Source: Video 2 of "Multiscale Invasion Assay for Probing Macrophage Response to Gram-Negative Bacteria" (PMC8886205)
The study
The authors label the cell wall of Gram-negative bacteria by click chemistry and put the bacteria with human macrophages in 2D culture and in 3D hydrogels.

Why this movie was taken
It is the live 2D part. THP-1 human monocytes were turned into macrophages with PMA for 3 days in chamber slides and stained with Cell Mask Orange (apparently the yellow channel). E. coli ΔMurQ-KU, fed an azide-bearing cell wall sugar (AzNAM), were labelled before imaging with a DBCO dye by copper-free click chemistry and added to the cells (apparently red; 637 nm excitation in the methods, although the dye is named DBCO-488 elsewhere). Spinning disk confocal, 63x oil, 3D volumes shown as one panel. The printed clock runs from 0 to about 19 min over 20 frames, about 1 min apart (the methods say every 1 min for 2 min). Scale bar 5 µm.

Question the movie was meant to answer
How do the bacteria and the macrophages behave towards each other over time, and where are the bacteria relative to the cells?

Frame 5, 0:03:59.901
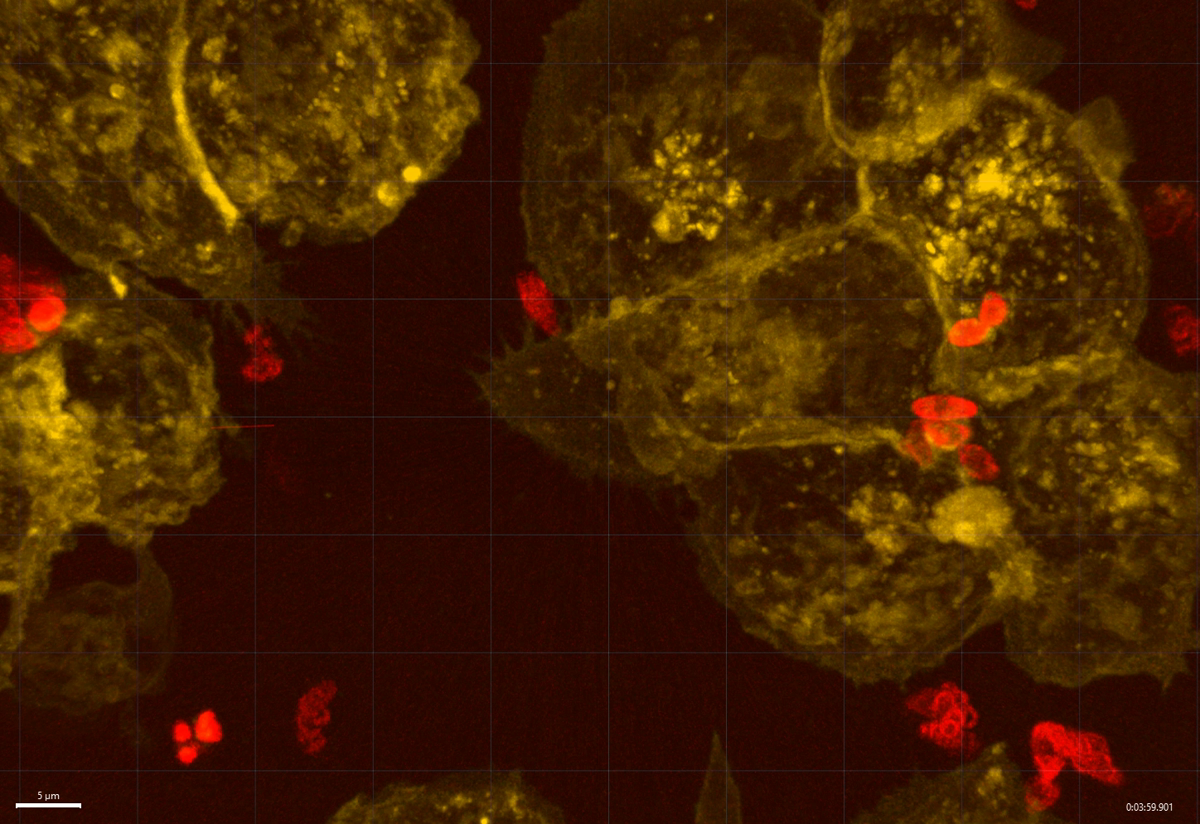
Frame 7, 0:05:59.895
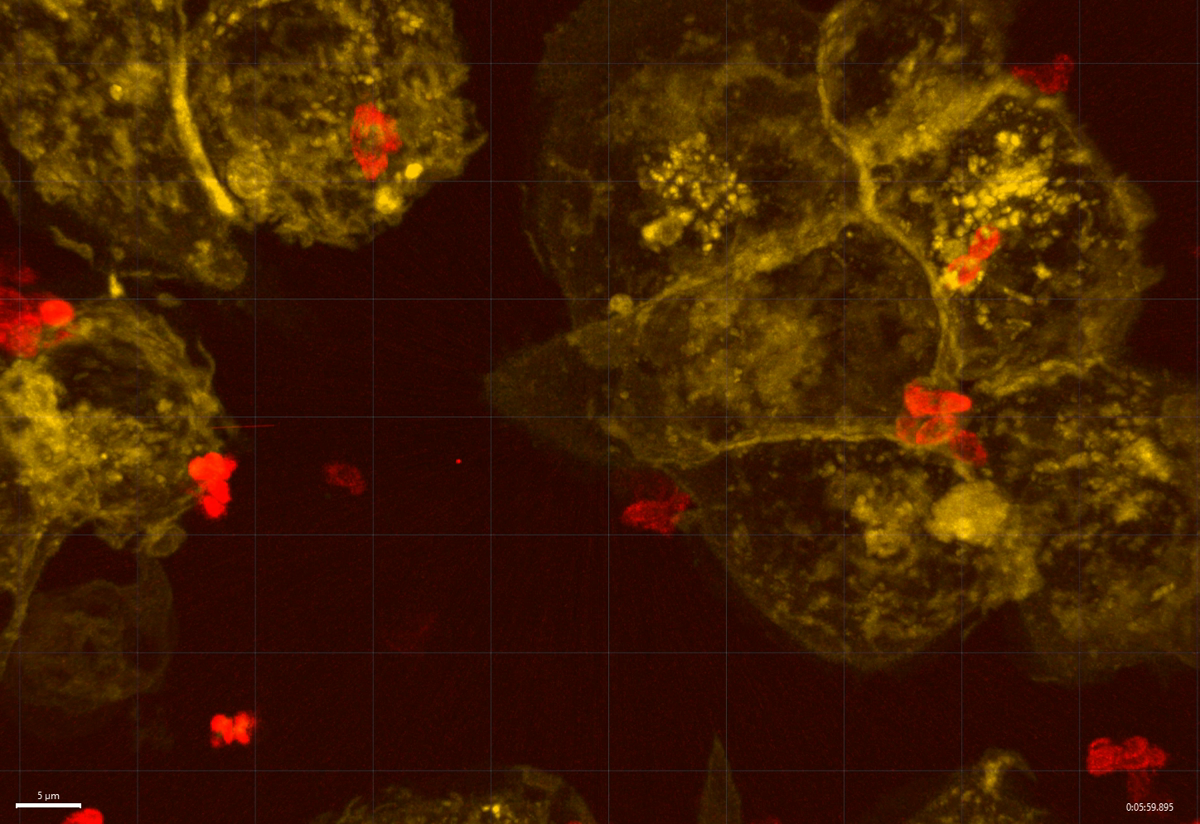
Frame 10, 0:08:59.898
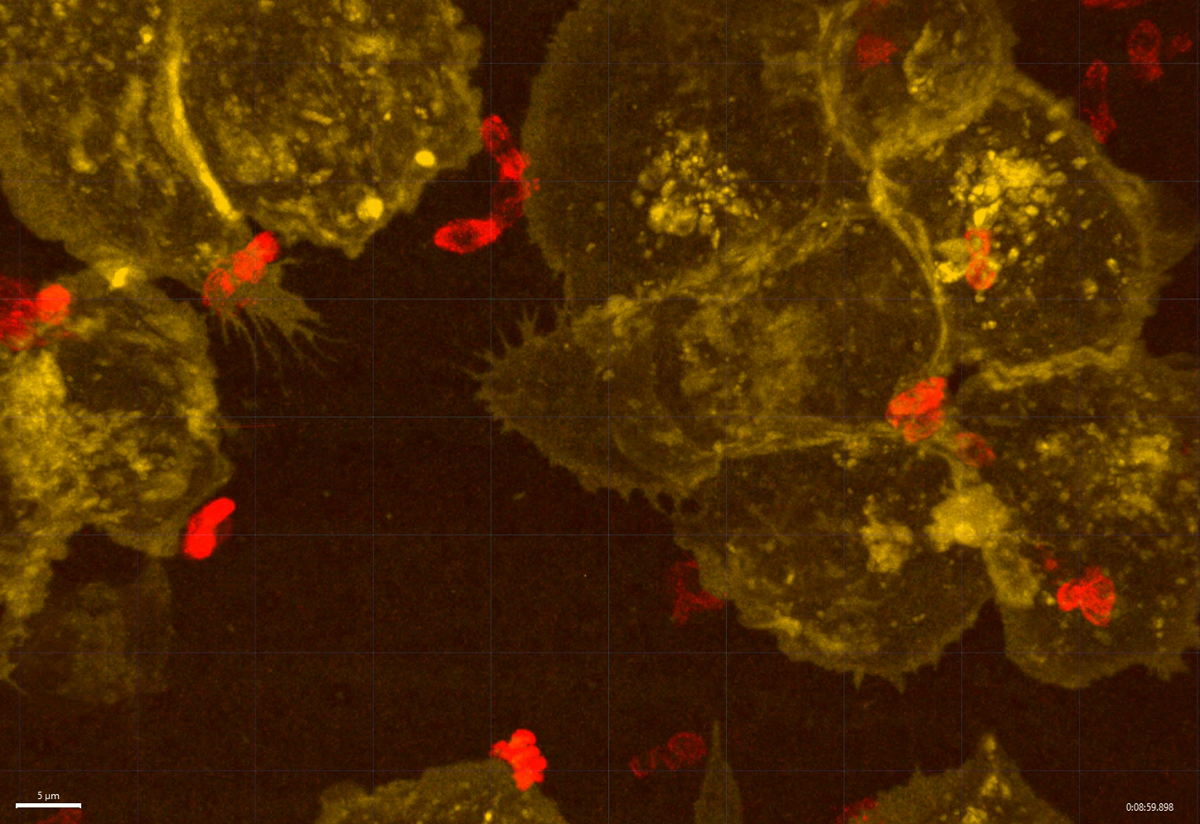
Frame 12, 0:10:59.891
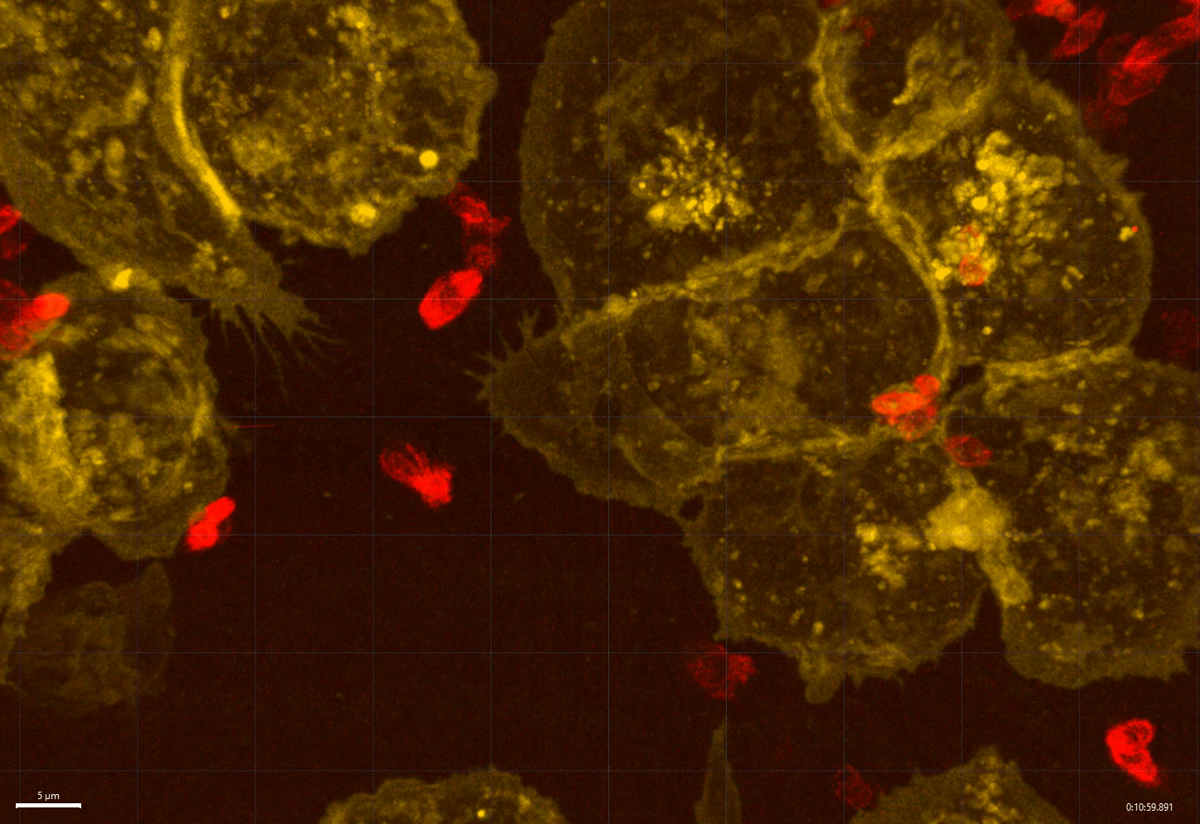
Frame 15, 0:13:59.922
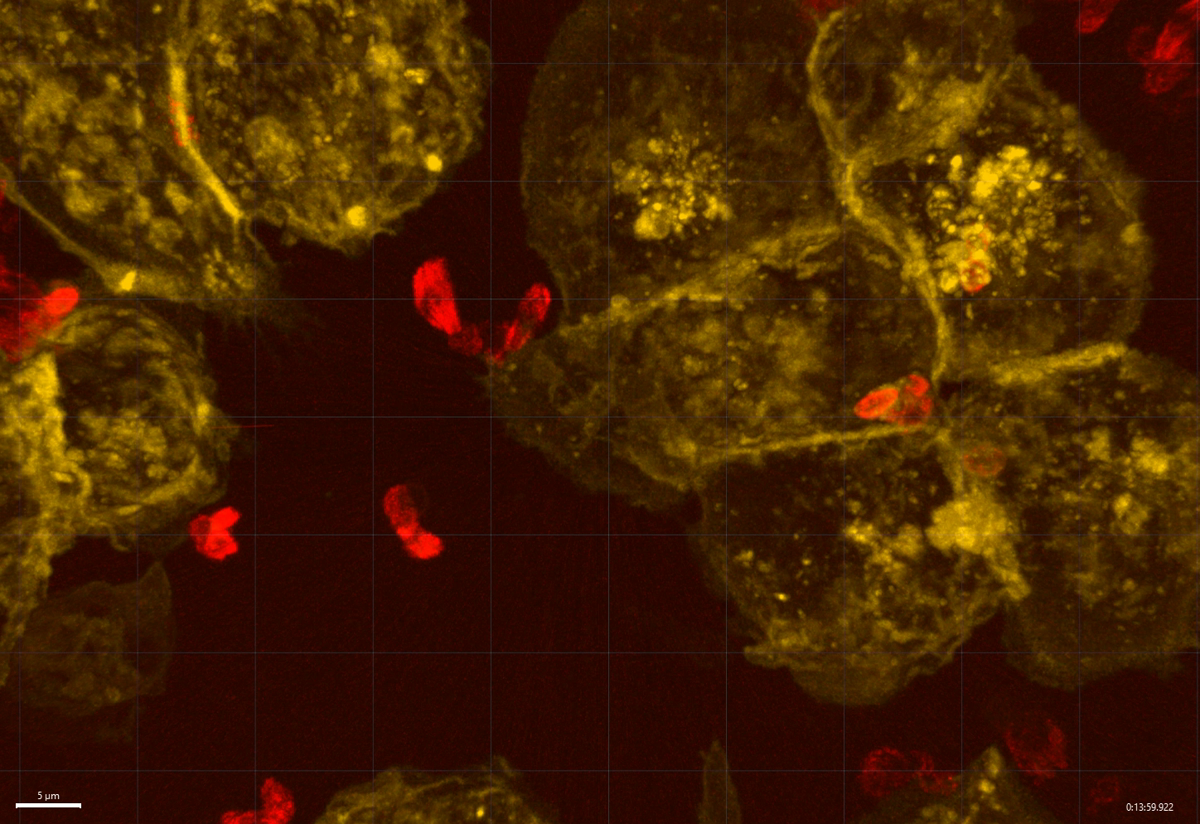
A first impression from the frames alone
A bacterial pair makes a burst-like move to a vesicle cluster, then parks as its wall signal fades. Seen: after minutes at the junction, the pair moves several micrometres within about two frames, then stays among bright vesicles to the end. Its outline dims and breaks up, and by frames 16-20 one member is hard to follow. The flank bacteria keep a stronger signal. Established: phagosomes can travel inward and fuse with endosomes and lysosomes. Inference: this may be fast delivery of an unseparated pair in one phagosome. Vesicle masking, depth or surface flow could also explain it.

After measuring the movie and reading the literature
Bacterial pair jumps inward; its label fades meanwhile
One joined pair of bacteria at a macrophage junction turns, moves about 4 micrometres in one minute to a cluster of bright vesicles and stays there, and its label fades about as much as that of some bacteria elsewhere that did not make such a move, so the fading does not show digestion.

What could not be tested comes first: this is a flat projection at one frame per minute, without depth, a lysosome marker or a bleaching control. Engulfment, motors, fusion and the cause of fading are therefore inferences. The movement rests on one pair in one recording.

A macrophage that swallows a bacterium encloses it in a phagosome, which often lingers near the edge and is then carried inward to the lysosomes. The first reader saw a pair of end-to-end E. coli that seem to do this, and whose wall label then fades.

The movement is real. The pair's centre moves under 1 µm per minute for four intervals, then 3.68 µm and 1.50 µm, and afterwards jitters by 0.1-1.35 µm per minute. The cells shift by about 0.1 µm. The pair turns toward the vesicle cluster as it goes, and bright vesicles then border both members. Video S1, the wide view of the same recording, gives the same 3.66 µm step: a check of the measurement, not a repeat. 'Burst' means only an average of 0.06 µm/s over one minute.

The fading is also real: at least 85% of the pair's red is lost, and neither late clipping nor vesicle brightness explains it. But it is not tied to delivery. A lone bacterium outside the vesicles falls from 118k to 21k. Of 20 nearly stationary spots followed in the wide view, all dimmed, to 0.27-0.93 of their frame 6-8 brightness; the pair's members reached 0.36 and 0.37, and two spots in another cell faded further. This corrects my first comparison of summed boxes, in which the pair faded most. Part of the loss is an acquisition step at frame 10. Uniform bleaching alone is also a poor fit, because rates differ and three bright tracks did not dim after frame 10. The cause stays open; breakdown or quenching may add to it.

The source paper reports engulfment within five minutes and shows bacteria beside a bright membrane cluster in Fig. 5A, but neither this move nor the fade. The move matches published phagosome behaviour: minutes of slow motion, then rapid centripetal motion at up to 0.1 µm/s with rotation and lysosome fusion (PMC9512794), and centripetal bead transport at about 2 µm/min (PMC5719076).

I conclude that this is one likely, unproven example of ordinary phagosome delivery, alongside a loss of label seen in 20 of 20 other followed spots. Faster imaging with a lysosome marker and an outside-only stain would settle the first; a fixed-sample bleaching control the second.

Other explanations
1) Pair outside, carried by membrane or retrograde actin flow above the vesicles (about 22%): such flow is about 2 µm/min, depth unknown. Against: 14 min parked beside vesicles that border each member.
2) Bacterial swimming or a fluid push (about 8%). Against: it stops and stays at the vesicles.
3) Fade by wall breakdown or lysosomal quenching (about 20% as main cause). For: pair is among the strongest faders; it drops 98k->62k in 11->12 while the lone neighbour reads 47k->62k; as summed boxes in a check it fell most (0.31 versus 0.37-0.82 for ten other objects). Against: single-spot comparison finds 2 of 20 fading further without such a move; the lone bacterium outside the vesicles loses about as much; a clump beside vesicles in another cell fell only to 0.46.
4) Depth, focus or acquisition change: a contributor. At 9->10 the background jumps 52->67, field-wide red falls 3727->2715 and the pair falls 157k->104k; the first fall coincides with the move.
5) Display clipping or vesicle masking: largely excluded for the late fade (clip 0 from frame 12 apart from rounding; G stable near 100).
6) Two phagosomes moving together: not excluded.

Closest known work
PMC9512794 (opened), nearest: about 70% of particle phagosomes in macrophages go from minutes of slow movement to rapid centripetal runs up to 0.1 µm/s, with rotation and lysosome fusion. Same: slow-to-fast switch, turning, speed, destination. Differs: bead sensors with maturation reporters, not live E. coli. PMC5719076 (opened): centripetal transport at 1.9-2.5 µm/min, large phagosomes persistent and ending near the nucleus; beads. PMC4752818 (opened): dynein-driven one-way motion of late phagosomes; beads. PMC3791455 (abstract only): macrophages lift and engulf E. coli, an earlier step. PMC3972680 (abstract only): maturation with E. coli in fly blood cells. Left as new: only that the cargo is an unseparated bacterial pair, n = 1.

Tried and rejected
My earlier reading that the pair fades fastest of all: from summed boxes; single-spot tracks overturn it. Stage drift as cause of the jump. Clipping or overlap as cause of the late fade. Rendering occlusion: green under 4 passing bacteria mostly matched neighbouring frames, 1 of 4 was lower, so not decisive. Video1 as an independent repeat. Attached free bacteria as bleaching control: saturated; a free pair fell 316k->210k in frames 12-20 but a neighbour entered its window. A check returned 28 tracks; I dropped 20-27, which by eye start on weak or empty positions (several rise instead of fading). Its linking allows at most 1.7 µm per step, so it cannot test for other jumps, and some of the 20 are parts of clumps, not proven single bacteria.

